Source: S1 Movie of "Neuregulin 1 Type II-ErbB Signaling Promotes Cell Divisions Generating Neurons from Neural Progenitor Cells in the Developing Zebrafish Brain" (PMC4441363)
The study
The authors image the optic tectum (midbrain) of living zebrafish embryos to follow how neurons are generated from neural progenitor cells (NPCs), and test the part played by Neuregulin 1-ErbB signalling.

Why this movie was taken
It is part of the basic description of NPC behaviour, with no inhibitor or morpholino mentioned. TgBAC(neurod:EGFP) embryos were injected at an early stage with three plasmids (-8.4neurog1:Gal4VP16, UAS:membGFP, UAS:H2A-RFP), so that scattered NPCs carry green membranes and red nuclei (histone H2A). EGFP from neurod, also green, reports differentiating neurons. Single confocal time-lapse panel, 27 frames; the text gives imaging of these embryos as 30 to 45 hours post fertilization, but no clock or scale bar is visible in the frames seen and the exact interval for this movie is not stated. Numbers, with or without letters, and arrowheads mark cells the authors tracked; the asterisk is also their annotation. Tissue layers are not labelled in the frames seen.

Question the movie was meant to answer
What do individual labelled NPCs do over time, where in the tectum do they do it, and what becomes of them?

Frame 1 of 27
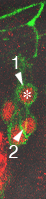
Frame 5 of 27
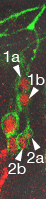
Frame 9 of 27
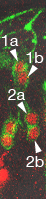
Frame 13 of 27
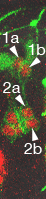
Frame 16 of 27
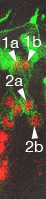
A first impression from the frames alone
Three cells each step apically by about one nuclear diameter around rounding or division, from different starting levels. Frames: cell 1 moves away from the pial side between frames 1 and 2, cell 2 between frames 3 and 4, and the unmarked neighbour between frames 5 and 6. Each moves roughly one nuclear diameter; part of cell 1's step is shared by neighbours. None is seen to reach the later dark line, and the two tracked cells divide at different depths. Known: nuclei in vertebrate neuroepithelia usually move to the apical surface before mitosis. Inference: the cells may run a shortened version of that movement triggered by G2 or mitotic entry, so cell 1's non-ventricular division could be an apical trip cut short rather than absence of the programme.

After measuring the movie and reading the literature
Dividing brain progenitors shift briefly, not consistently
In one zebrafish midbrain clone, three of three cells shift toward the ventricle by about half to one nuclear width while rounding or dividing, but only two exceed background motion and none of five similar divisions in two drug-washout movies shows an independent shift at that moment, so a shortened ventricle-directed trip is not supported.

What is missing comes first. No frame precedes cell 1's rounding, there is no cell-cycle reporter, and no second untreated subventricular clone was found. A G2-triggered trip therefore cannot be tested directly. The comparisons that could be run went against it at division, with one exception given below.

Progenitors usually carry their nuclei to the ventricle before dividing. In this tectal clone they divide well short of it, and the first reader proposed a cut-short trip.

Three of three cells do shift toward the ventricle. Cell 1 and an unmarked cell each move 16 px, about one nuclear width, while the pial neuron moves -0.2 and -3.1 px. Ten steps outside these events range from -0.7 to +9.7 px. Cell 2's 9.6 px lies inside that range, and several references shift the same way by 3-6 px. So two of three exceed background, and the steps are not equal. Cell 2 and the unmarked cell also reach the same level.

Timing points to mitosis itself. Cell 1 is round and marked mitotic in frame 1, with separated chromatin 11 min 43 s later. The unmarked cell is already swollen before it moves and loses about half the shift one frame later.

In S5, two marked cells move basally while rounding, and a green cell's apical shift is exceeded by its sister's. In S4, neither marked cell moves apically in its rounding interval. That is none of five. These embryos were recovering from an ErbB inhibitor, and S4's 25 min sampling could miss a brief step.

The exception is earlier in S4. Before these mitoses, cells 1 and 2 drift 14 and 20 px apically while neighbours drift 5 and 10. Cell 2's excess is clear, so slow apical movement can precede a subventricular division, although it ended about four frames before that mitosis. S2 is the positive control: cell 3 travels far and reaches the surface before its round mitotic stage.

No membrane signal above background extends below the clone, though faint fibres would be missed. Zebrafish non-apical progenitors may keep or lose apical contact; mouse basal progenitors retract it.

Fig 1I shows cell 1 before and after, and Fig 3E shows the S4 divisions; neither figure nor the passages read describe the displacement.

Seen: displacements around rounding or division in one clone. Inferred, untested: crowding and rounding as cause. A division-linked apical movement remains at about 7%.

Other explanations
1. Truncated interkinetic migration triggered by G2 or mitotic entry: about 0.08. Tests needed: earlier frames, cell-cycle reporter, apical marker, perturbation; none can be run here. For: 3 of 3 apical in the main movie; S4's earlier drift in 2 of 2 cells, clearly beyond neighbours in one; directed movement surrounds division in retina. Against: 0 of 5 at rounding in S4/S5; steps follow rounding for cell 1 and L; in S2 the true trip is long and reaches the surface before the round mitotic cell; no green process above background below the clone, though faint fibres would be missed.
2. Drift or focus artefact for all three: about 0.10. For: regional jitter of 3-6 px, enough for most of cell 2. Against: cell 1 and L move 16 px while the pial soma moves -0.2 and -3.1.
3. Soma recoil when a process detaches at rounding, as main cause: about 0.08. No retraction was measured.
4. Tracking swap, for L alone: about 0.15. For: B overlaps in frame 6. Against: one large ringed cell in each of frames 5, 6 and 7.

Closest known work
Nearest opened: PMC5356445 (passages): zebrafish non-apical progenitors in spinal cord, hindbrain and telencephalon; some keep and some lose apical attachment, one detaches and divides subapically, imaged ones give two neurons. Same kind of division; no step size in the passages read, and my word search found no tectum passage. Left as new: only the size and timing of three displacements in one tectal clone.
PMC4441363 (source, passages): same divisions and their SVZ position, not the displacement.
PMC2791877 (passages): zebrafish retina; stochastic motion plus directed movement surrounding division, ending in apical mitosis, unlike here.
PMC2398773 (passages): mouse basal progenitors retract the apical process before mitosis; different species.
PMC5931692 (search abstract only, not opened): M-phase rounding and tissue elasticity assist nuclear movement near the apical surface; different position.

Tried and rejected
My first version said by eye that S4 shows no apical step; tracking narrows this to the rounding interval, because earlier drift exists. S4 and S5 seeds were placed by eye and refined locally; the asterisks hide the nuclei of S4 cells 1 and 2 and S5 cells 1 and 2 in the marked frames, so ranges are given. S5 ring fits failed for cell 1 in frames 2-3. Whole-field phase correlation was confounded by moving labels. Brightfield top-edge position jumped up to 16 px and was not used. S2 lower-blob centroids merge nuclei. S2 frames 10-25 were searched for another division and no clear one was seen. Centroids of 2a in frame 5 and 2b in frame 6 are contaminated. The process test detects clone membranes (column maxima 44-88) and finds 0-10 below them, but misses faint or out-of-plane fibres.

